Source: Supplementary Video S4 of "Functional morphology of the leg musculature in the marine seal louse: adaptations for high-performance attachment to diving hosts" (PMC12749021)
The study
The authors compare the legs and leg muscles of the seal louse Echinophthirius horridus, a blood-feeding insect living in the fur of diving seals, with those of the human head louse, using X-ray microtomography and confocal microscopy. They also film live seal lice on different substrates: polishing papers of several roughnesses, seal hair and human hair.

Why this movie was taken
It is the human-hair test, a strongly curved, cylindrical substrate, unlike the flattened seal hair. A live, untreated seal louse moves freely. Brightfield stereomicroscope, single view, natural colours, no fluorescent marker. The body has head, thorax and abdomen; three pairs of legs arise from the thorax, each ending in a claw opposed by a thumb-like counterpart. Recorded at 25 frames per second; many frames in the file are repeats, and no clock or scale bar is visible in the supplied frames.

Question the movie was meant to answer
Can a seal louse hold on to and move along a human hair, and how does it use its legs?

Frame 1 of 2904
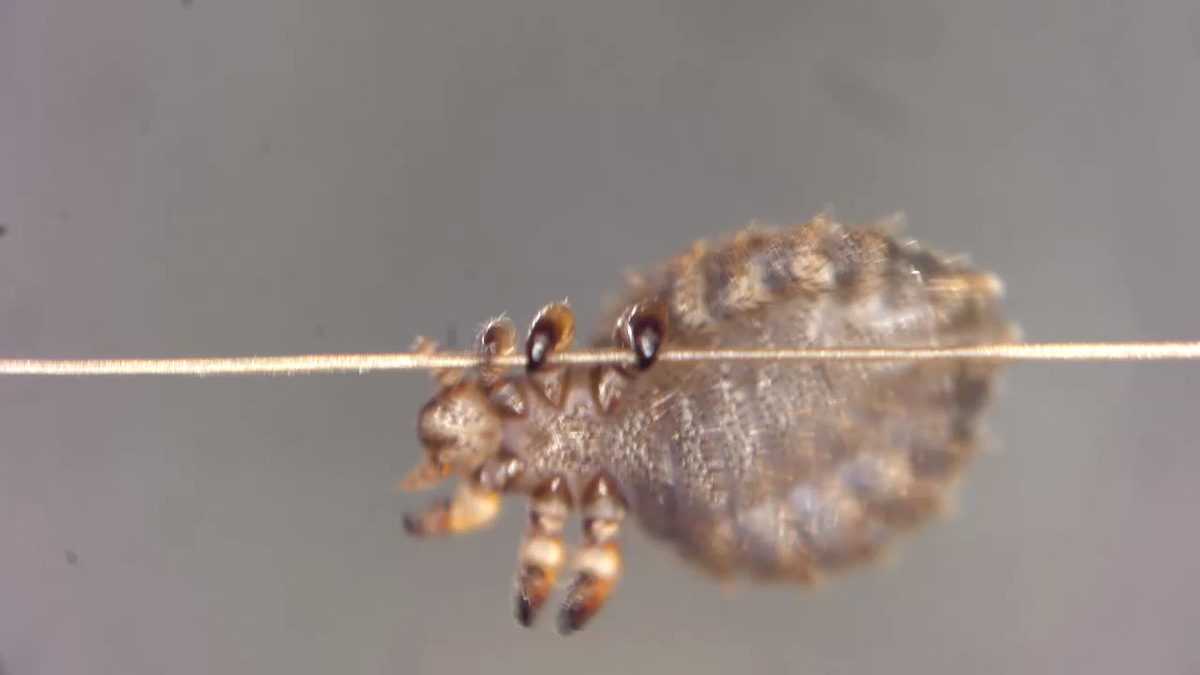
A seal louse is clinging belly-first to a single fibre, taken to be human hair, with the legs of only one side. Its six short legs arise from the compact thorax, behind a small head and in front of a broad, bristly abdomen. Each leg works as a clamp: the claw closes against a thumb-like counterpart and traps the hair between them. In insects generally, a flexor muscle pulls the claw shut through a long tendon, while opening relies largely on elastic recoil because the claw has no extensor muscle of its own. Such a clamp suits an animal that must stay in the fur of a diving seal. The test is whether tools used on flattened seal hair can also hold a thin, round fibre, and whether they can release and re-grip in a sequence that carries the body along.

At this moment the middle and hind claws on the gripping side hook over the hair, their dark tips crossing it. The smaller foreleg also reaches it, but its closure is unclear. The three opposite legs extend into free space, so two or three clamps appear sufficient to hold the body. One frame cannot show whether the louse is resting or about to step.

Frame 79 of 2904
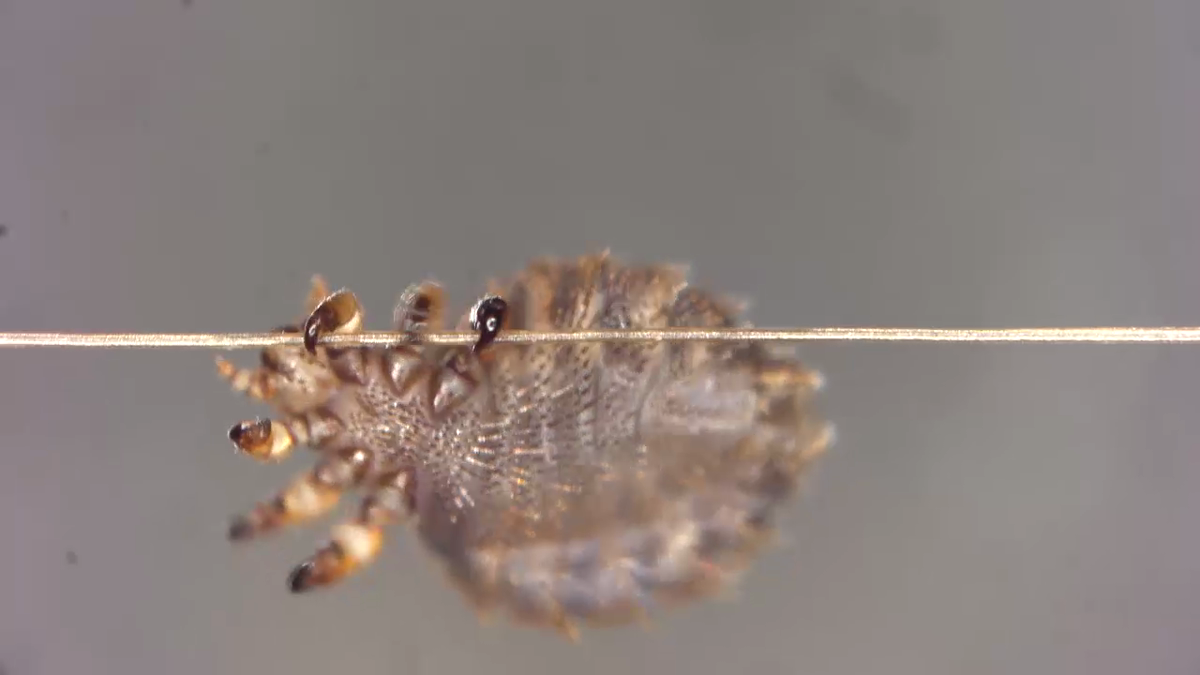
The louse is now walking, not just hanging: it has hauled itself headward by roughly a third of its body length using only the three legs on the hair side. The foreclaw and hind claw first moved forward while the middle claw kept its place. The middle claw then re-gripped close behind the foreclaw while the other two held, and the cycle began again. The middle leg now appears lifted off the hair in mid-step, with the fore and hind claws hooked across it.

This alternation resembles one side of the tripod gait common in insects, and it always leaves at least one clamp as an anchor. The gripping legs probably flex to pull the thorax forward, and the body swivels under this one-sided pull. The opposite legs also swing but catch nothing, perhaps still driven by the walking rhythm. The foreleg's unclear grip at the start was probably a step in progress.

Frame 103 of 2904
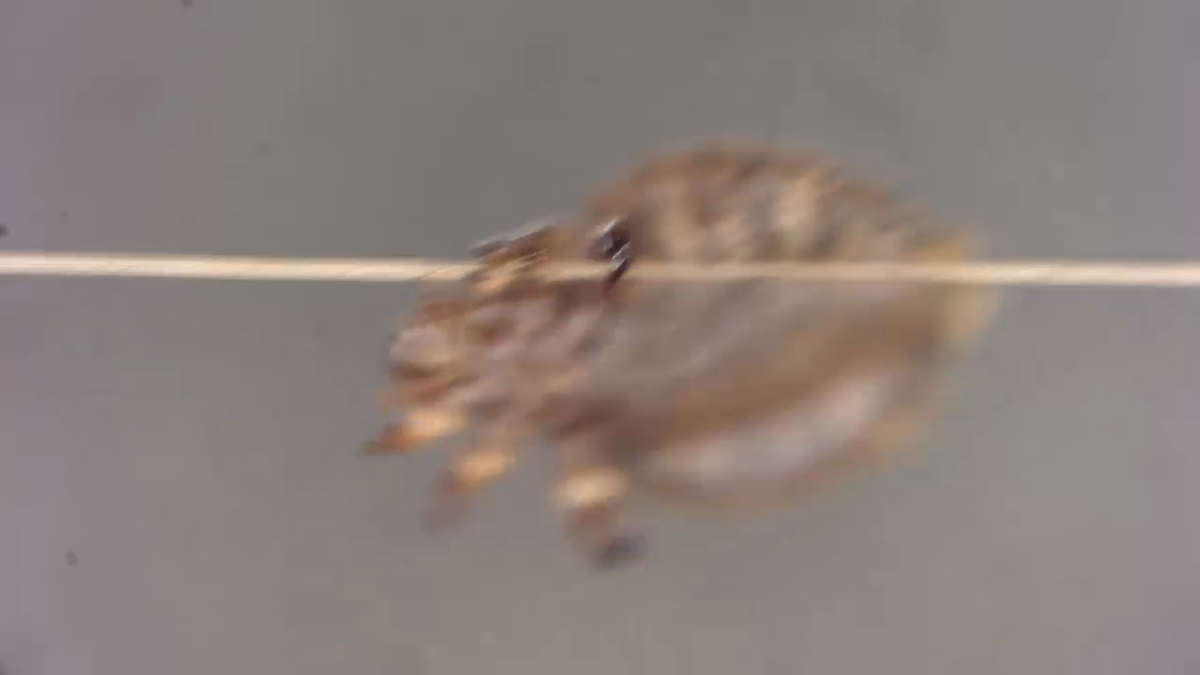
The louse completes the middle leg's step, then seems to stop stepping and hold on as the hair itself moves. The middle claw swings forward and closes just behind the foreclaw while the fore and hind claws keep their places, confirming that this leg was in mid-step. With all three clamps shut, claws and hair then shift together, first tailward along the hair's length and then sideways. The claw spacing changes little while it can be seen, so this is probably the fibre being moved from outside, not backward walking, though sliding cannot be excluded. Blur now hides the fore and middle claw tips; the hind claw still crosses the hair.

The free hind leg sweeps from pointing headward to pointing outward and tailward, probably a power stroke with nothing to push against. With no grip on that side, the body pivots about the clamps: the head swings away from the hair and the abdomen swings farther across it.

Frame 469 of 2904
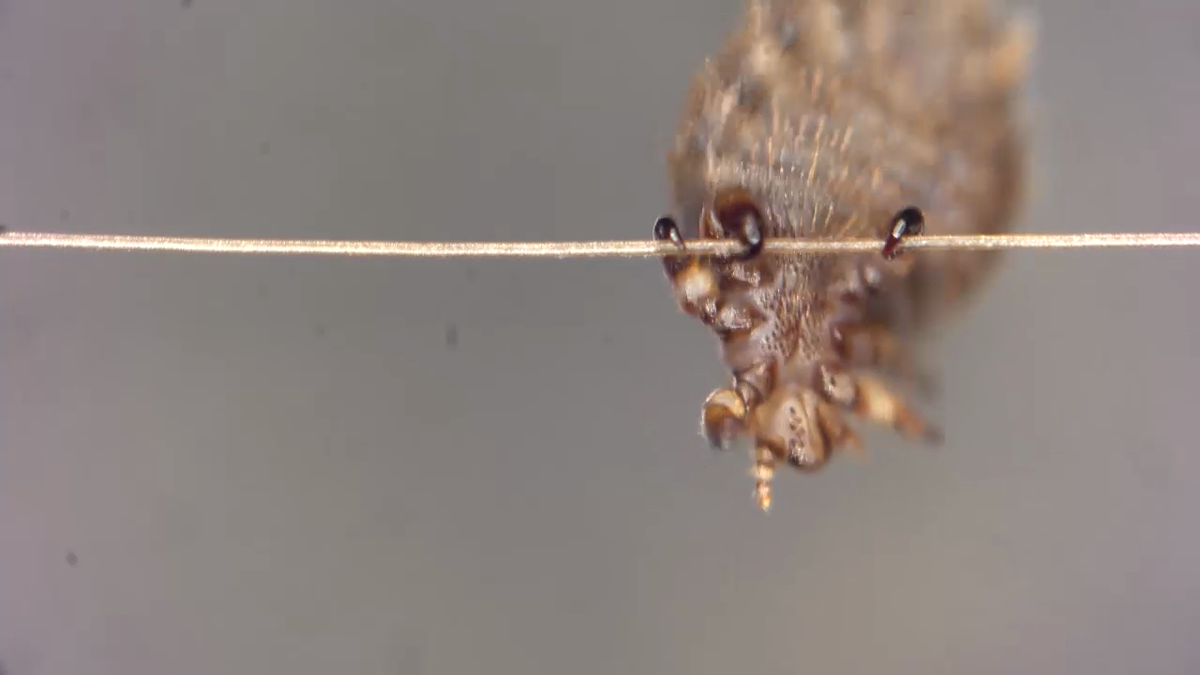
The louse finishes one more step, then stops walking and turns on its anchors until it can grip the hair from both sides. Within about a third of a second, while fibre or view is still shifting, the hind claw closes up behind the middle claw and the foreclaw reaches far ahead, so the walking rhythm continues through the disturbance. No pull follows. About a second later the foreclaw lets go, reaches past the hair and then folds back beside the head. The middle and hind claws stay closed. After a small widening between them, they hardly shift along the fibre while the body swings from oblique to nearly crosswise, head pointing away from the hair. The clamps therefore resist sliding on this thin, round fibre yet let the legs rotate around them. Muscles at the leg bases probably drive the turn, though the hanging body's weight could help.

The free legs on the opposite side keep sweeping, and by the end one, apparently the hind leg, has hooked its claw over the hair beyond the other two. This makes searching for a foothold a better explanation for their swings than an idle walking rhythm. Three claws now hold from both sides, a wider, probably steadier base.

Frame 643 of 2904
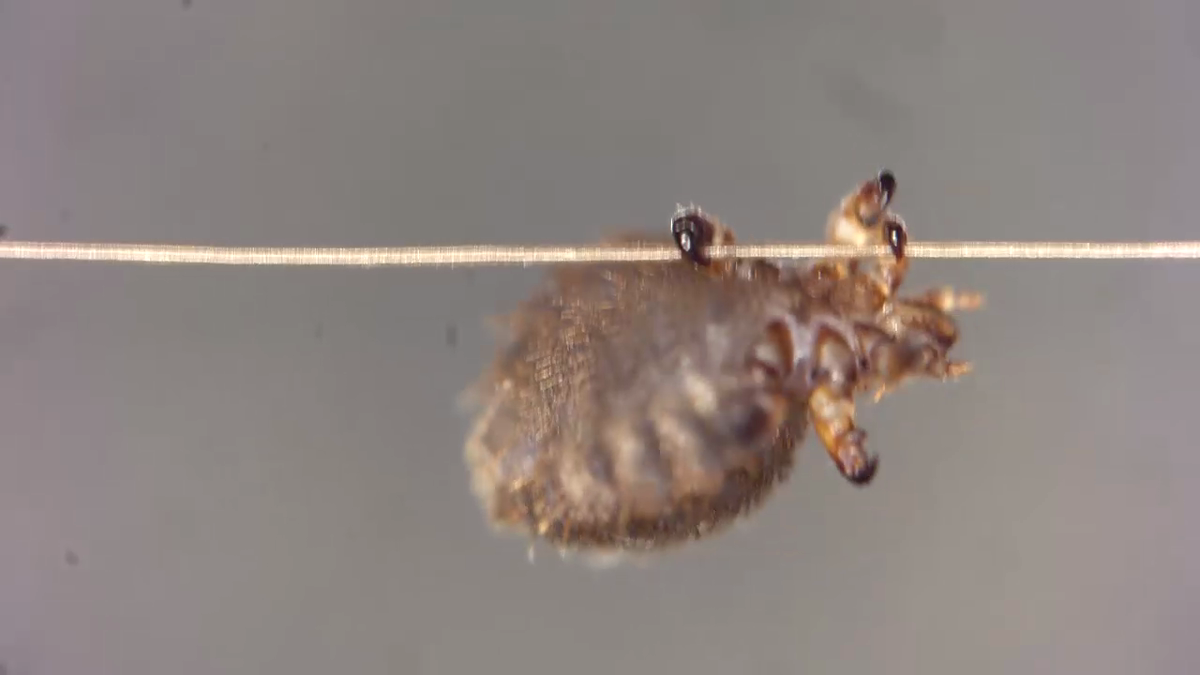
The louse completes a turnabout by handing its weight from one side of the body to the other. The two original claws release one after the other, leaving the newly placed opposite hind claw as the only clear anchor. That claw keeps its place while the abdomen swings to the other side of the hair and the head comes round. Judged from which legs now grip, the animal has probably reversed its heading. One clamp therefore seems able to carry the body on this round fibre while also serving as a pivot; leg muscles and the body's own weight could both drive the swing.

The new hair-side legs then begin a familiar sequence: the foreclaw hooks the hair ahead, and the middle leg reaches across it and swings forward to just behind the foreclaw, not yet clearly closed. Late in the interval the hind claw and foreclaw shift tailward together, keeping their spacing, so the fibre or view was probably moved rather than the louse slipping.

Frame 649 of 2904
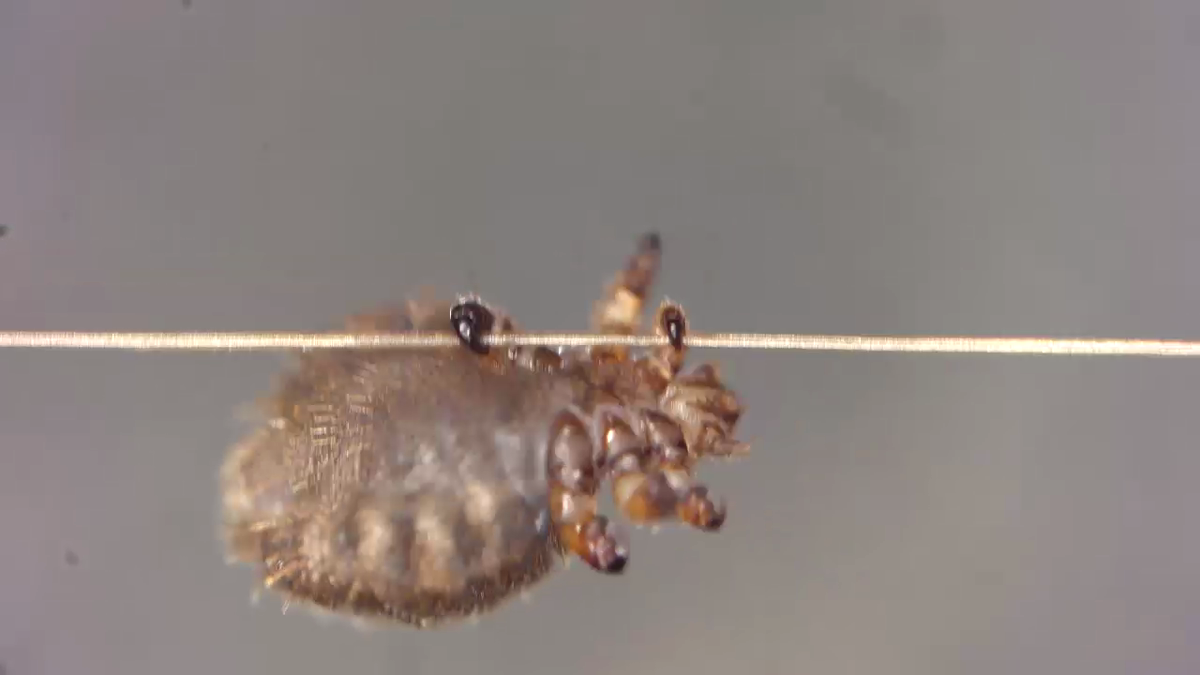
The louse holds its grip through a fast displacement while its middle leg stays in mid-step. In about a quarter of a second, hind claw, foreclaw and hair shift together, tailward along the fibre and also sideways. The two claws keep nearly the same spacing, so this is most likely more of the fibre or view being moved, not walking or slipping. Two closed clamps thus appear enough to hold the body, although the force on them is unknown.

The middle leg has not re-gripped behind the foreclaw: it now stretches straight past the hair with its claw free, probably still reaching for a hold. The body turns slightly about the two clamps, bringing its long axis closer to the hair and the free-side leg bases into clearer view. There, the hind leg now extends outward and at least one leg in front of it is bent headward, probably searching, but neither finds a foothold.

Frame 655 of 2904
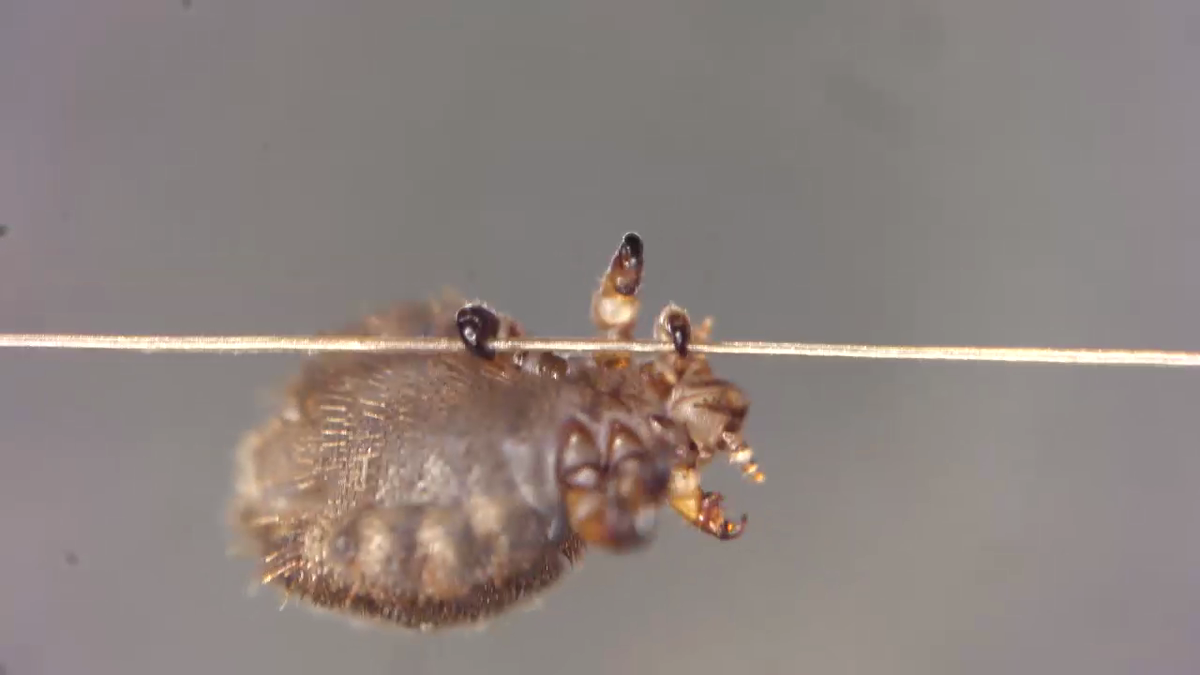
The louse keeps hanging from the same two clamps and searches with its other legs, without stepping along the hair. Over about a quarter of a second, the hind claw and foreclaw stay hooked across the fibre at almost the same spacing, and the body shifts barely more than they do. The middle leg still reaches past the hair, but it swings slightly tailward and its dark claw tip comes into focus, so the leg is probably sweeping for contact rather than loading a grip.

The free side is more active. The hind leg folds from outward to headward, in front of the thorax, where it and the middle leg blur together, through motion or by leaving the focal plane. The foreleg now holds its claw well apart from the thumb-like counterpart. This is the open clamp that a hair must enter before the flexor shuts it; relaxation of that muscle probably lets the joint spring open. None of these legs catches the hair.

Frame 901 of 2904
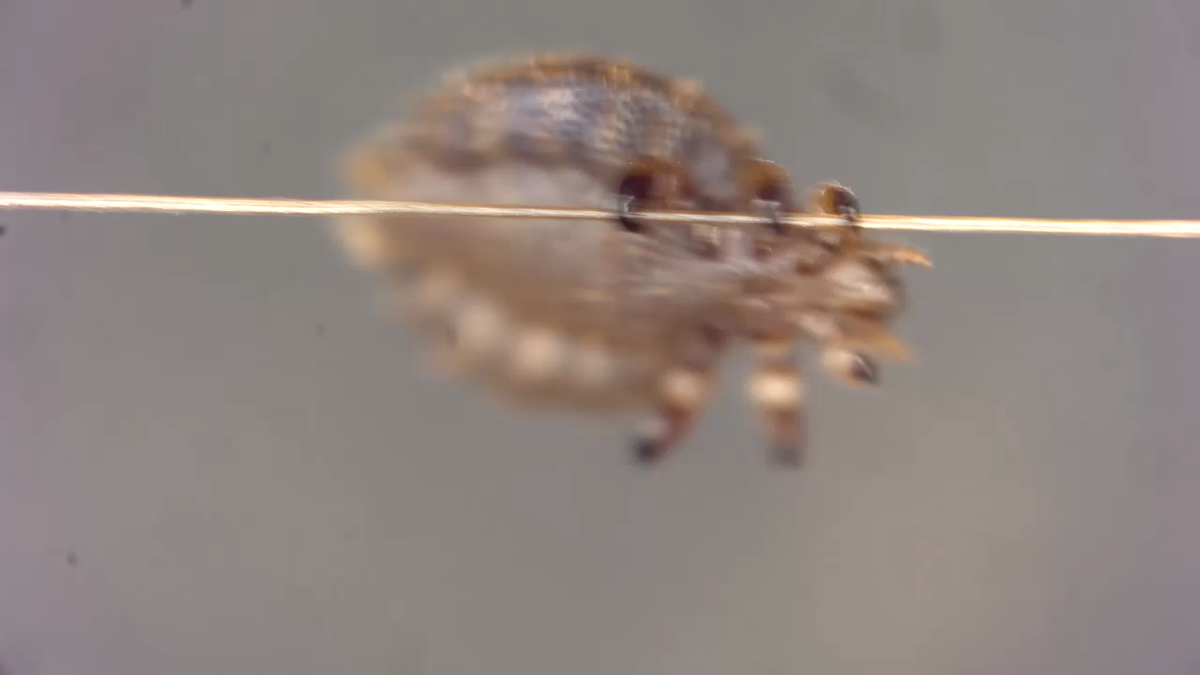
The louse ends its search and walks again, carried entirely by one side of its body. The middle leg draws back toward the hair and settles close behind the foreclaw, apparently re-gripping, while the hind claw holds its place; the foreclaw then moves on. The hind claw steps up behind the middle claw, anchors as the middle claw and then the foreclaw move ahead, and catches up once more. Bunching and spreading the claws this way moves the body headward by nearly half its length before the view or fibre shifts sideways near the end.

The claws step in the same cyclic order as in the first walk: foreclaw, hind claw, middle claw. What differs is the timing. The hind claw now follows the foreclaw after about 0.6 to 1.2 seconds instead of within about 0.4, so the three steps are spread out more evenly, like a wave running from hind to middle to foreleg. At the end the middle and foreclaws step again while the hind claw skips its turn and stays put. In walking flies, too, coordination varies with speed, with more tetrapod-like stepping when slow (PMC3545443); here the load on the held claws might also set when each may lift, but that is a guess.

The free legs unfold and swing without catching anything. The body also rolls, its free side sinking out of focus, probably because one-sided clamps let it rotate about the hair.

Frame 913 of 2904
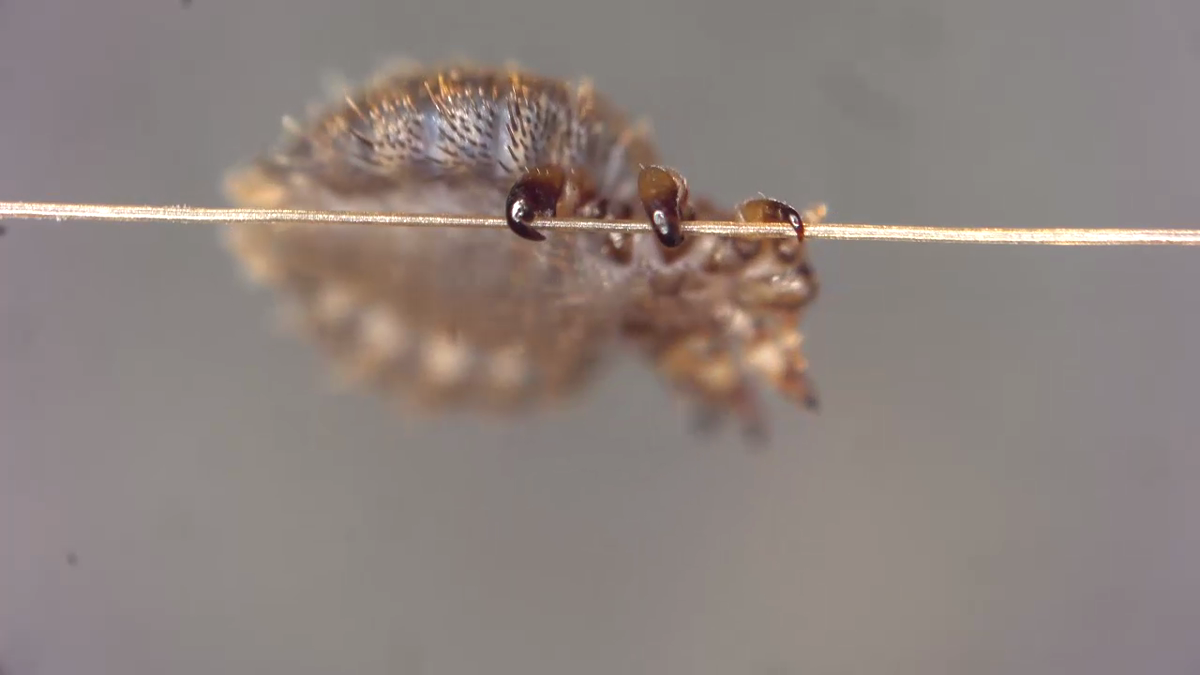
The louse sets its foreclaw farther ahead, then holds with all three hair-side claws. The hind claw, middle claw and body shift tailward together at first, probably because the fibre or view was moved, though sliding cannot be excluded. The foreclaw shifts less, so its distance from the middle claw grows by more than half while the hind-to-middle spacing hardly changes. After this short reach the body scarcely advances, so no pull has followed yet.

Sharper focus shows how the claws hold: the middle and hind hooks are stout and dark, probably heavily hardened cuticle, and their tips pass beyond the hair. The slimmer foreclaw also crosses it. The hair is much thinner than the hind hook's curve, so hooking may help secure the hair along with any squeezing against the hidden thumb.

The free middle and hind legs swing headward and bunch together, then pause without a foothold. The near antenna also swings up to the hair beside the foreclaw, perhaps touching it.

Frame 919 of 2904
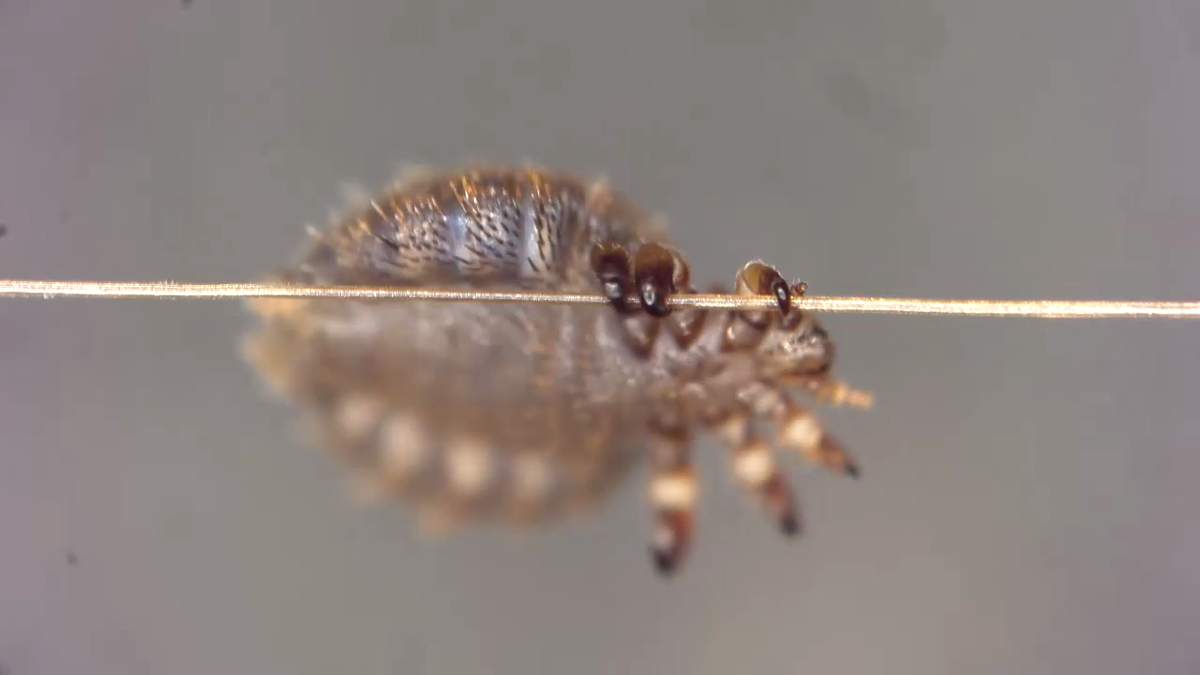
The louse brings its hind claw up for the next pull. Within about a quarter of a second, the middle claw and foreclaw nearly keep their places along the hair while the hind claw leaves its trailing hold and moves headward to just behind the middle claw. Its dark tip reaches the hair, but its closure is unclear. The body advances only slightly, so this is mainly a transfer of footholds. The hind claw takes up the turn it had skipped and again follows the foreclaw's reach, as it has in both walks. That makes the order foreclaw, hind claw, middle claw look like a real stepping sequence with flexible timing rather than chance.

With only two clear anchors during the step, the abdomen also shifts across the hair toward the free side, probably as the body turns or rolls about the clamps. The bunched free legs fan outward and come into better focus, their claws touching nothing. They could be searching again, or swinging with the walking rhythm. Hair and animal also shift sideways together, probably from movement of the fibre or view.

